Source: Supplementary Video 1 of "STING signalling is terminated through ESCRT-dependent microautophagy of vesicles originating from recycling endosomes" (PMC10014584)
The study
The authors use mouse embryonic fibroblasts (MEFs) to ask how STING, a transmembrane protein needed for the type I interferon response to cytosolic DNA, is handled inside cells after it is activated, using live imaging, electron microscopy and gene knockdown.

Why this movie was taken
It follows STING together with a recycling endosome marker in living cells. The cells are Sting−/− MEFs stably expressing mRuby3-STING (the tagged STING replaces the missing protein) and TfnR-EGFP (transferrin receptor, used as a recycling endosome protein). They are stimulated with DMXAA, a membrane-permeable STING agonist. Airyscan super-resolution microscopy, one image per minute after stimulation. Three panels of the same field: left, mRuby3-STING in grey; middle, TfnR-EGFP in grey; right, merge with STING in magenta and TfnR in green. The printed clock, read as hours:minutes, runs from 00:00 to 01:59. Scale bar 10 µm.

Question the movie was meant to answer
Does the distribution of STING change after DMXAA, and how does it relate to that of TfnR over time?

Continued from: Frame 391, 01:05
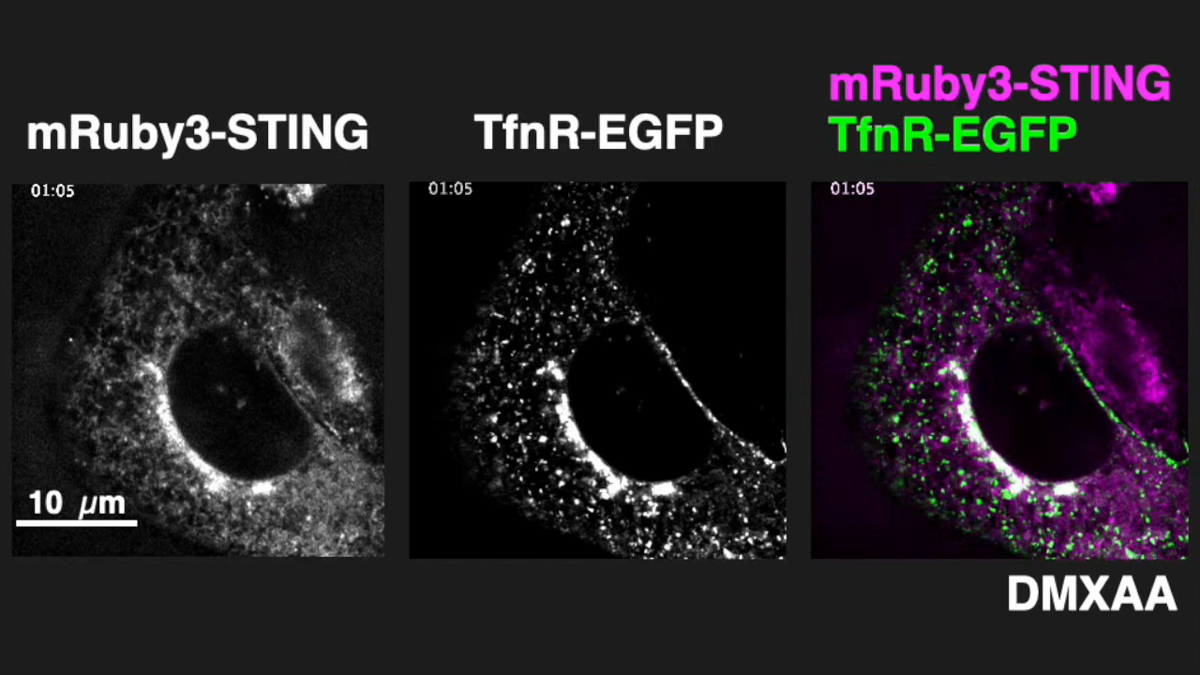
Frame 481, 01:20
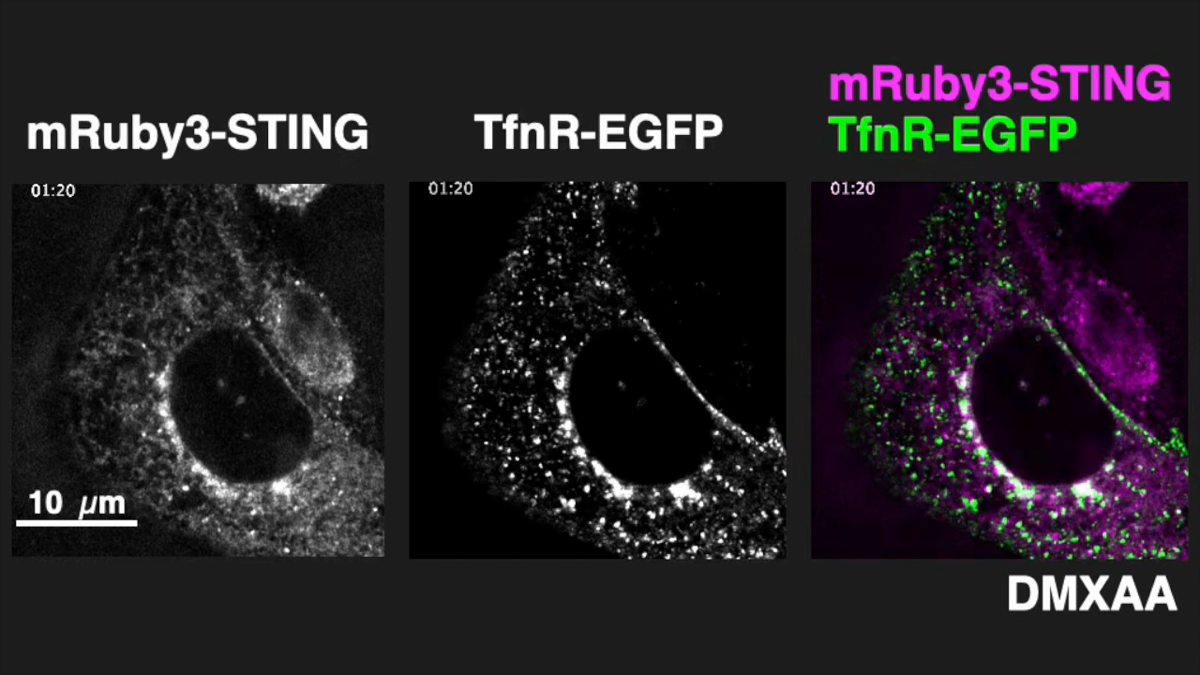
Activated STING is now probably leaving the presumed Golgi region, as its compact ribbon breaks up. The mRuby3-STING ribbon stays nearly continuous until about 01:12, apart from losing its hooked upper end. It then thins and breaks gradually into beads, and by 01:20 only separate spots and a few larger clumps remain along the nucleus. Relative to the outer cytoplasm, this perinuclear zone falls from about 4-fold to 3.3-fold brighter. Meanwhile small STING spots in the cytoplasm roughly double in density, to about six per 100 µm². Loss beside the nucleus together with gain outside strengthens the case that these spots are post-Golgi carriers.

TfnR fragments in the same pattern and its perinuclear enrichment falls in parallel, so part of this is probably a shared Golgi-endosome cluster coming apart, rather than STING leaving alone. About half of the STING spots coincide with TfnR puncta, well above chance, as expected if STING passes from the trans-Golgi into recycling endosomes. Most distant TfnR puncta remain STING-poor, so only a minority of endosomes are involved.

The neighbour's STING patch becomes diffuse as its nuclear outline blurs, so a changed focal section probably explains much of that dimming; its earlier patch, present for more than half an hour, still fits Golgi accumulation.

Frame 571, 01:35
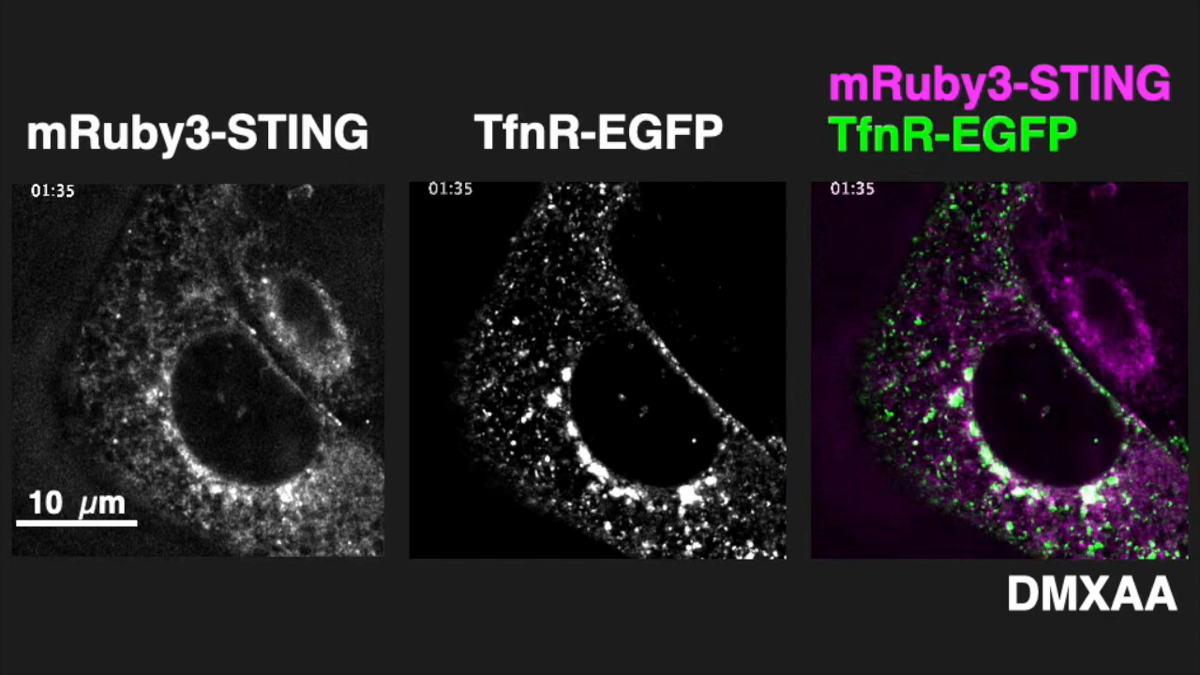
Activated STING stays in the broken-up perinuclear membranes rather than draining from them quickly. The beads and clumps of mRuby3-STING beside the nucleus persist through about 01:32, briefly regrouping along the lower arm. Relative to the outer cytoplasm they hold roughly steady at 3.3 to 3.7-fold, so the ribbon's breakup did not lead to rapid clearance. In the last minute they look duller and more spread out, but TfnR drops at the same sites at the same moment, so a focus shift or local rearrangement explains this better than selective STING loss.

Small STING spots in the nearby cytoplasm become only slightly more frequent, and more than half coincide with TfnR. Post-Golgi export into or past recycling endosomes is therefore probably still going on at a modest rate, balanced by consumption that the movie does not report. TfnR stays in bright clumps at the same sites as STING, and the balance between the two there changes little. Distant TfnR puncta are still mostly STING-poor.

The neighbour's nucleus returns to the focal section, ringed by STING with several bright spots rather than one compact patch. This fits vesicular STING there, although its changing section prevents a firm timeline.

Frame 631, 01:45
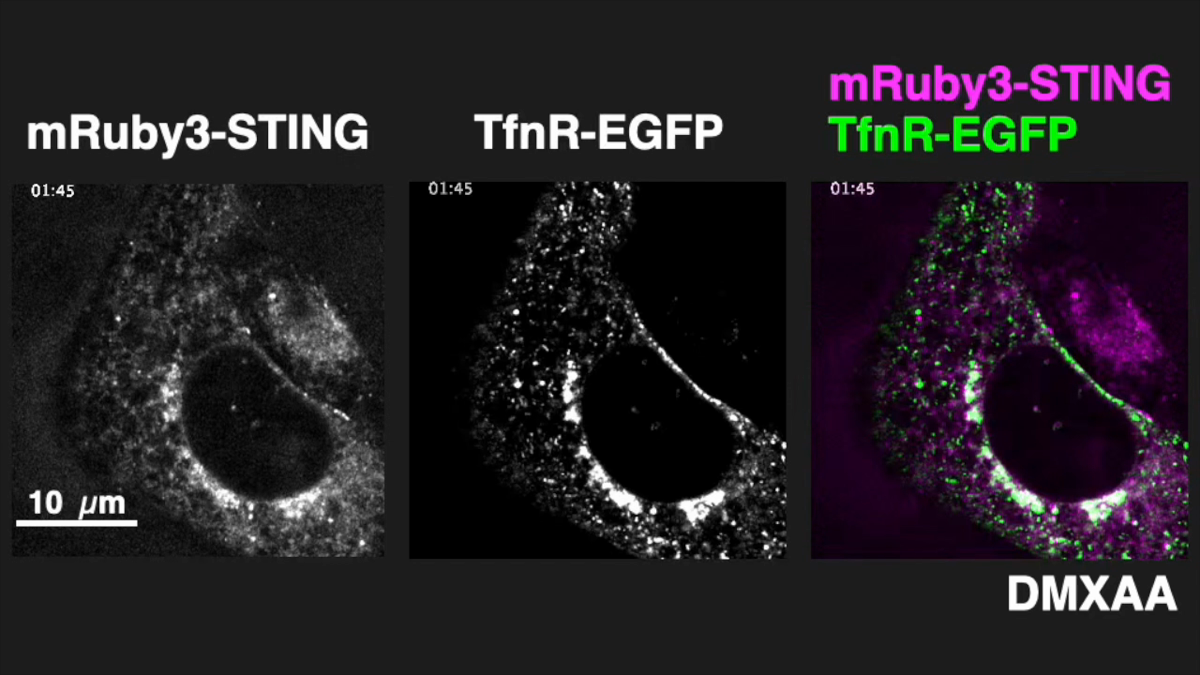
Activated STING is still held next to the nucleus, where the membranes carrying it regroup rather than disappear. Until about 01:38 mRuby3-STING and TfnR share separate beads. From about 01:40 these draw together into three denser clusters along the nuclear envelope, which persist to 01:45. Both proteins rearrange in step and overlap closely. Such joint movement suggests shared or tethered membranes, probably recycling endosomes and trans-Golgi gathered on microtubules, though fusion between them is not resolved.

Relative to the outer cytoplasm, STING in these membranes becomes slightly more prominent, because the remaining ER-like signal fades faster. That fits slow emptying of the ER pool while the perinuclear pool is retained; bleaching alone would dim both together, though a focus change could contribute, since the neighbour's nucleus blurs out again. Distinct STING spots stay frequent in the cytoplasm, and about half coincide with TfnR. Those with TfnR could be STING in recycling endosomes; those without could be Golgi carriers or lysosome-bound vesicles, which no marker here separates.

TfnR also forms a more continuous line along the margin facing the neighbour, probably plasma membrane seen edge-on. A fainter STING line follows parts of it, which could be thin ER or nuclear envelope pressed against the margin, or a little STING at the surface.

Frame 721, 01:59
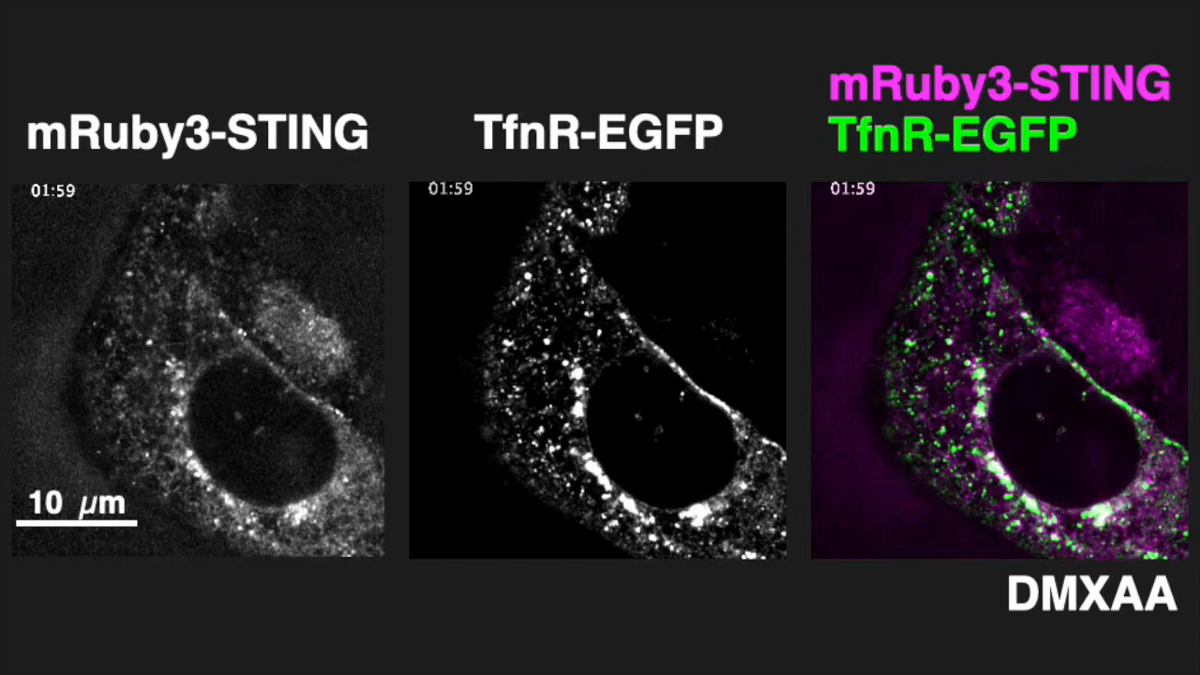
The membranes that hold activated STING beside the nucleus break up again, but they keep their STING relative to the rest of the cell. The three clusters of mRuby3-STING and TfnR persist to about 01:52, then loosen into a string of beads along the nuclear envelope by 01:59, with one larger clump on the lower arm. The regrouping at 01:45 was therefore temporary. STING in the beads looks somewhat dimmer, yet the outer cytoplasm dims more, so the perinuclear zone remains about four times brighter than its surroundings. STING and TfnR keep much the same proportion there. Selective loss of STING from these membranes is therefore not shown, and each image appears rescaled to a similar mean, so total STING loss cannot be read directly.

Small STING spots remain frequent in the cytoplasm, about eight per 100 µm². Roughly half lie on TfnR puncta; the others could be lysosome-bound, but no lysosomal marker shows it.

Over two hours, STING shifted from the ER to a perinuclear compartment that increasingly matched TfnR, then partly dispersed into spots. Most distant TfnR puncta stayed STING-poor, with only a small excess of STING-positive ones late on, so STING probably meets recycling endosomes mainly near the Golgi. Complete clearance is not seen.

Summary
STING waits in the ER until an agonist activates it. From other work, it then moves to the Golgi, activates TBK1 at the trans-Golgi network (PMC10511044), and is sorted through endosomes to lysosomes for degradation (PMC9899276). At 00:00 mRuby3-STING fills the ER network and nuclear rim, while TfnR occupies scattered, largely separate endosomes. STING gathers beside the nucleus gradually, hinted at by 00:04 and clear by 00:14 as a crescent, very probably Golgi, where TfnR also concentrates. Relative to the outer ER the crescent rises from about 1.5-fold to 4-fold by 00:36 and stays there to about 01:05, as the ER mesh fades. From about 00:48 small STING spots appear in the cytoplasm, and about half coincide with TfnR. STING and TfnR then remodel together: a narrow ribbon at 01:05, and beads with more STING spots by 01:20, when the perinuclear zone's share falls. They regroup into three clusters by about 01:40, then loosen again by 01:59. The late beads dim, but the surrounding cytoplasm dims more, so selective STING loss from them is not shown. ER-like STING never disappears completely.

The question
STING's distribution clearly changes after DMXAA: it moves from the ER (00:00) to a juxtanuclear crescent (00:14, 00:43), then into beads and small spots (01:20, 01:59). Its relation to TfnR also changes, from largely separate to closely overlapping near the nucleus. The best evidence that STING reaches TfnR-positive membranes is the joint remodelling after 00:59 and the cytoplasmic STING spots after 00:48, about half of which lie on TfnR against about one fifth by chance. Most distant TfnR puncta stay STING-poor. The movie therefore answers the redistribution clearly but the relation to recycling endosomes only partly. Shared membrane, direction of transfer and final fate are unresolved, with one main cell, no Golgi or lysosome marker and no unstimulated control shown.

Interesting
First, TfnR itself becomes concentrated beside the nucleus, from about 1.5 times the outer cytoplasm at 00:00 to 2.5 times at 00:14 and over 4 times by 00:30. Activated STING might reorganise recycling endosomes, but drift in focus or cell shape could contribute. I am moderately sure of the change, not the cause. Vehicle-treated cells, DMXAA-treated Sting−/− cells and transferrin recycling assays would test it.

Second, the shared compartment goes from ribbon to beads, regroups into clusters, then beads again (01:05 to 01:59). Golgi fragmentation or microtubule-driven clustering could explain this. The pattern is fairly clear, the mechanism a guess. Imaging cis- and trans-Golgi markers in volume, with and without nocodazole, would separate these possibilities.

Third, STING spots start at about 00:48, well before the ribbon breaks up, and increase to about 01:40. In the study's movie of STING with ubiquitin, another DMXAA-treated cell also gains scattered STING spots from about 00:50, many later positive for ubiquitin, so the timing is probably general. The spots may carry STING through recycling endosomes toward lysosomes. I am fairly confident of the onset, less of their fate. Total loss cannot be judged, because each image appears rescaled to a similar mean. Lysosomal labelling, bafilomycin, photoactivated STING and unscaled intensities with bleaching controls would help.

